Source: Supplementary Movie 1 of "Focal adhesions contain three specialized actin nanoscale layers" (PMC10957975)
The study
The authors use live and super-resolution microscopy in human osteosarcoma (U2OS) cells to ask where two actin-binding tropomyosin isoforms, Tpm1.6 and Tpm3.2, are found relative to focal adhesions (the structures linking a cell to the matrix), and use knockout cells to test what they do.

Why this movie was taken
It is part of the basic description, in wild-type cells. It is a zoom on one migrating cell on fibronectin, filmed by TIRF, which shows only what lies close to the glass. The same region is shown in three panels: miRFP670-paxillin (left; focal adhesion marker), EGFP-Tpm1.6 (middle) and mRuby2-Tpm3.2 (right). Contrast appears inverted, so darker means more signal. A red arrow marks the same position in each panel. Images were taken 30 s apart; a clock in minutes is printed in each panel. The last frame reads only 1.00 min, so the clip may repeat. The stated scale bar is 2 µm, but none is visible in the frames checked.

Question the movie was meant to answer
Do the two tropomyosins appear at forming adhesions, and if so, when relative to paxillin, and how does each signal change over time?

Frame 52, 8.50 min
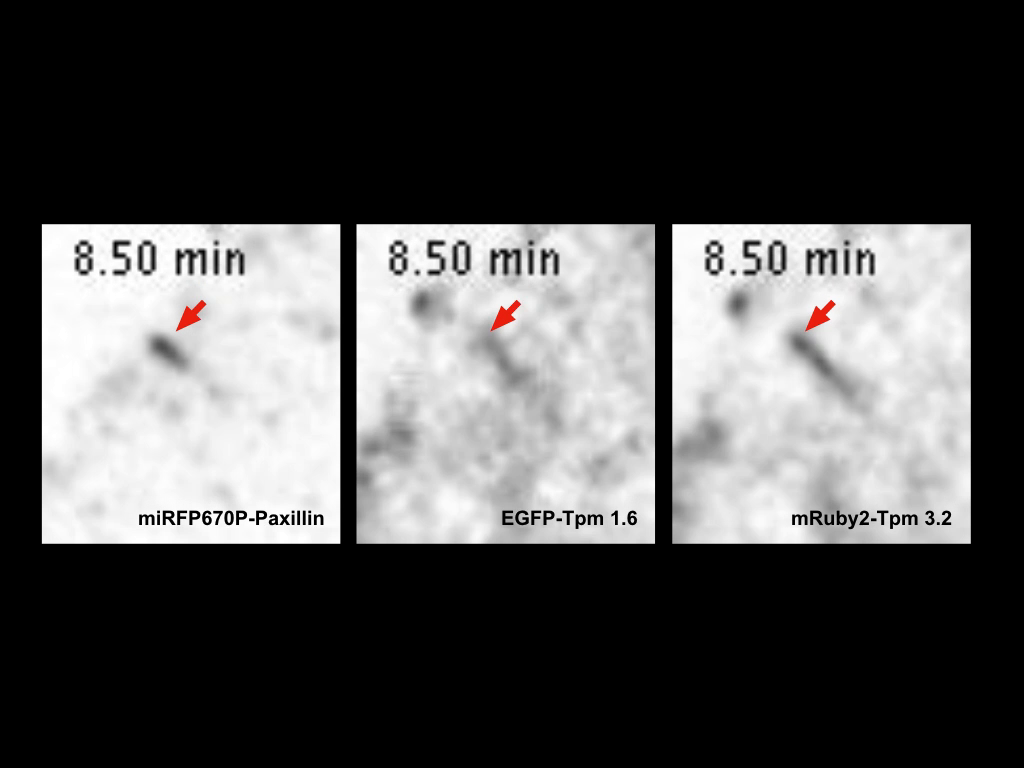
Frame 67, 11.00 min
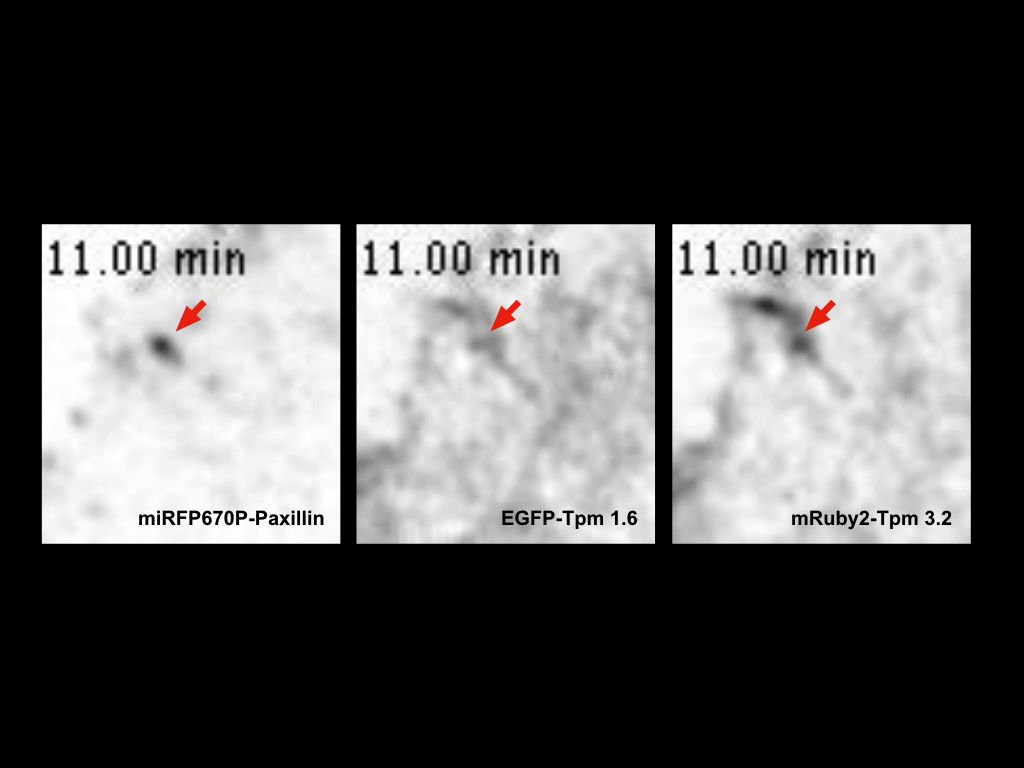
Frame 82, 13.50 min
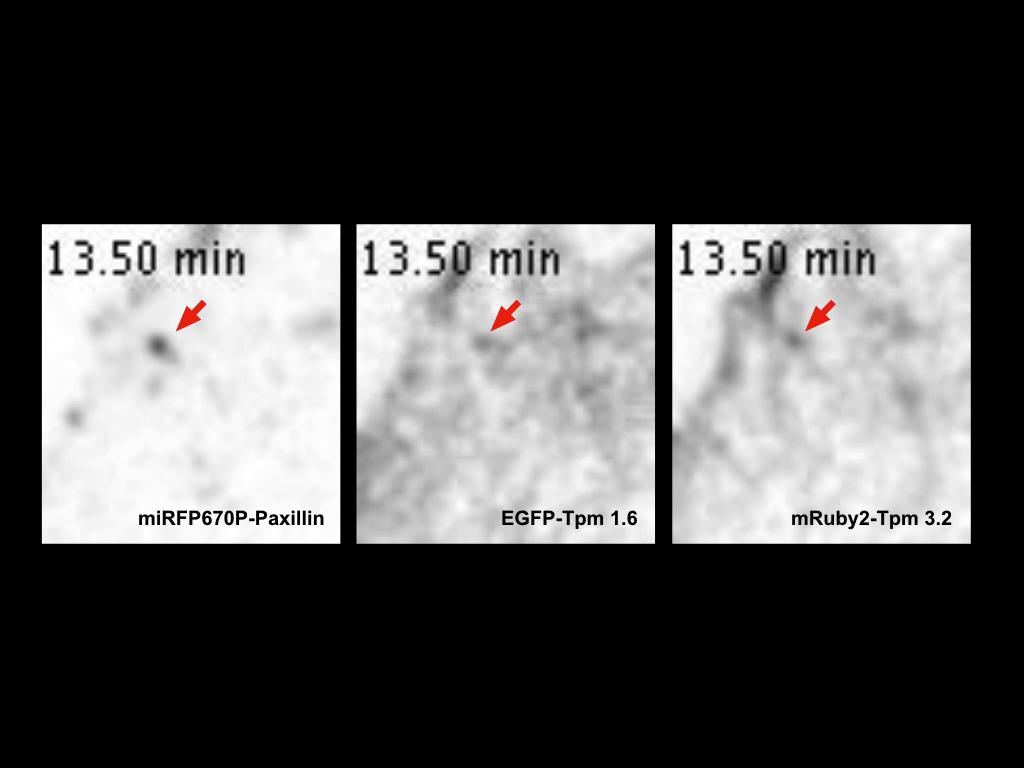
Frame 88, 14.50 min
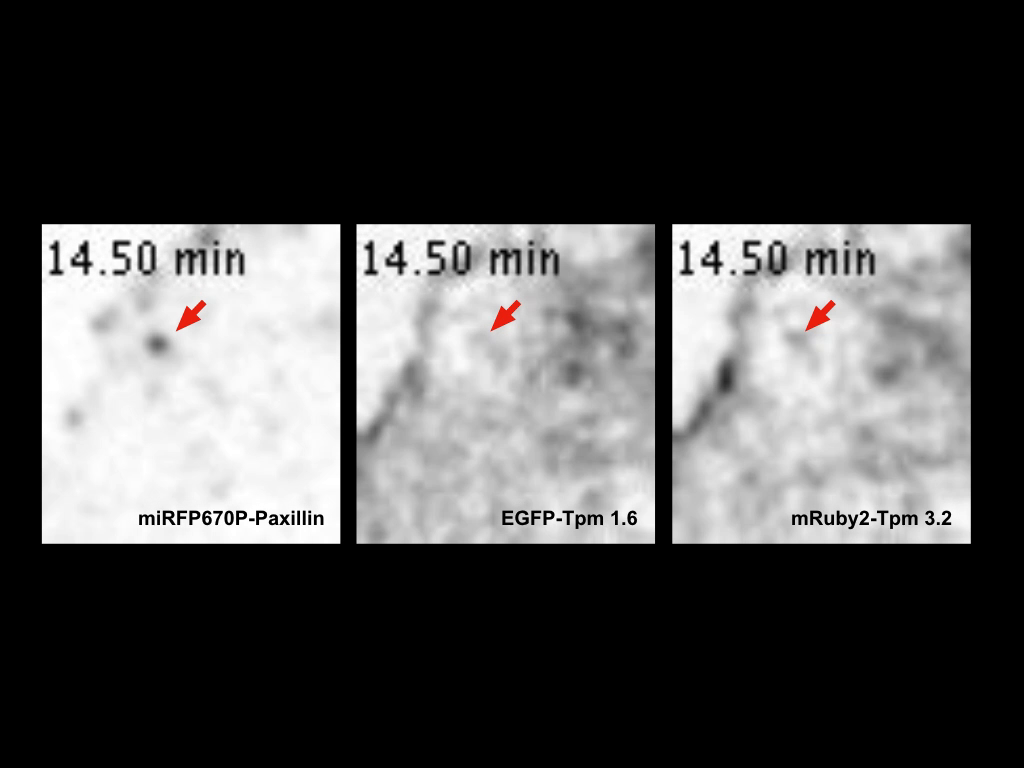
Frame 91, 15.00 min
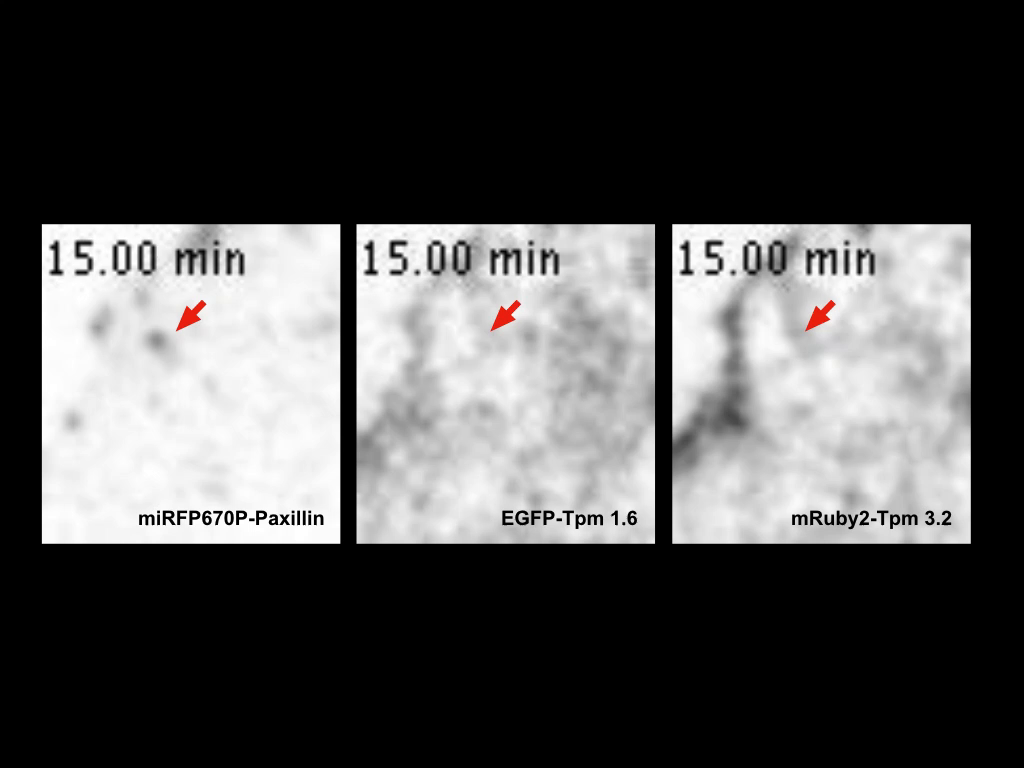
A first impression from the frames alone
The two isoforms separate along one bundle: Tpm3.2 at the scaffold end, Tpm1.6 along the shaft. Frames: at 10.50 min Tpm3.2 forms a compact focus at the paxillin patch with a thin tail, while Tpm1.6 traces the shaft with no matching focus. At 12.50 and 13.00 min Tpm3.2 is nearly confined to the adhesion focus while Tpm1.6 still traces a faint line inward. Similar Tpm3.2-only peaks occur at 7.50 and 10.00 min. Knowledge: tropomyosin isoforms can mark filament populations with different regulators. Inference: the adhesion-embedded and shaft segments may contain different filaments, perhaps at different heights, which this two-dimensional view cannot separate.

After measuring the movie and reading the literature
Two tropomyosins favour different bundle parts
At one adhesion in one cell, one tropomyosin form sits mainly at the adhesion while the other is spread more evenly along the attached actin bundle, a difference of degree that the source paper itself reports, with the fluorescent labels swapped.

A focal adhesion holds the outer end of an actin bundle to the matrix. The first reader proposed that late in this movie Tpm3.2 sits at the adhesion end while Tpm1.6 runs along the shaft, and that the two segments therefore hold different filaments.

What this movie cannot test comes first. It contains one usable adhesion with one label combination and no height information, and no other movie shows both isoforms live. A search of the remaining paxillin patches found no second clean, independent case.

In that one adhesion the direction is right but the contrast is of degree. I followed the bundle inward from the paxillin peak and compared background-subtracted adhesion and shaft signals. Tpm1.6 was relatively more shaft-weighted in 5 of 6 images from 10.5 to 13 min (mean ratio 0.59 against 0.36) and in 13 of 15 from 7.5 to 14.5 min. Equality at 12.0 and a slight reversal at 13.5 min go against it. The claim that Tpm1.6 has no matching focus fails: its adhesion signal exceeded control lines in 6 of 6 images of the window. It looks absent because its background is higher. Of the two extra times cited, 7.5 min is Tpm3.2-only at the adhesion and 10.0 min is not. Shaft signals are weak: each isoform clearly exceeds control level in only 3 of 6 images, and at 10.5 min Tpm3.2 has the stronger tail in absolute terms. Before about 10 min an inner paxillin patch lies in the shaft window.

The interpretation is well supported, but by the source paper rather than by this movie. Its text says that Tpm1.6 spans the adhesion and extends into the dorsal stress fibre while Tpm3.2 is mostly restricted to the adhesion. Figure 1a-c shows this with labels exchanged relative to the movie, and Supplementary Fig. 1b averages 11 adhesions from 5 cells; there too the difference is partial. Super-resolution gives mean heights of 92 nm for Tpm3.2 and 116 nm for Tpm1.6, repeated in ventral-fibre adhesions and rescued knockouts. The authors also argue that adhesion filaments mostly do not continue into the stress fibre. So both checks the reader asked for, label swap and 3D position, are in print. A 2013 review describes an earlier version with older names, which I equate with Tpm1.6 and Tpm3.2 from background knowledge.

What is seen is a graded lateral difference on one bundle. That it reflects different filaments there is inferred. I first suggested that Tpm3.2 retreats faster than Tpm1.6 as the adhesion ages; the ratios of both fall, so that is withdrawn. This is a published result seen again, and scores low.

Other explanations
1. Fluorophore, contrast or display effect. For: the EGFP panel has higher median background (about 45-58 vs 35-45 at 8.5-13 min), which hides the Tpm1.6 focus; scaling unknown. Against: a shaft/adhesion ratio does not depend on linear gain; cells with swapped labels show the same order. As sole cause about 8%.
2. TIRF depth effect as the fibre rises. For: dorsal fibres rise from adhesions (established knowledge). Against: the longer excitation wavelength reaches deeper and would favour mRuby2-Tpm3.2 on the shaft, opposite to what is seen (inference, not measured). About 3%.
3. Noise, crossing filaments, or the inner paxillin patch. For: ruffles cross at 11.0-11.5 min, shafts near control level, inner patch before about 10 min. Against: same direction in 12-15 of 15 images with three tracings. About 9% as sole cause.

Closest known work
PMC10957975 (source, opened): same isoforms, cells and contrast, quantified with swapped labels and with 3D super-resolution; only the later time points of this adhesion are not printed. Nearest outside paper opened: PMC3843815 (2013 review, passages), which reports Tojkander et al. 2011: only Tm2 along entire stress fibres, while Tm1, Tm5NM1 and Tm5NM2 concentrate at distal ends corresponding to focal adhesions. Tm2 = Tpm1.6 and Tm5NM2 = Tpm3.2 is from my own knowledge of the nomenclature (a check found no paper for it); Tojkander 2011 itself was not opened. PMC11748362 (passages opened): Tpm4.2 in stress fibres, different isoform and question. Left as new: nothing beyond an unprinted stretch of one adhesion.

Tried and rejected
Straight fixed-angle profiles: bundle curves off the axis, shaft underestimated. First ridge version failed; second drifted off the paxillin patch, its focus values discarded. Final version pins the path to the patch and was repeated with each tropomyosin alone as tracer. Control lines were rerun with exactly these settings. Other paxillin patches were measured: the best, near (167,171), is about 67 px inward on the same bundle, so it is an inner patch and not an independent adhesion. There Tpm1.6 was more inward-weighted in 7 of 8 images at 5.5-9 min (one of the seven near-equal) but had a focus of its own in most. The other patches had no traceable bundle. Rejected: 'no Tpm1.6 focus' at 10-13 min; 'Tpm3.2 retreats faster'.

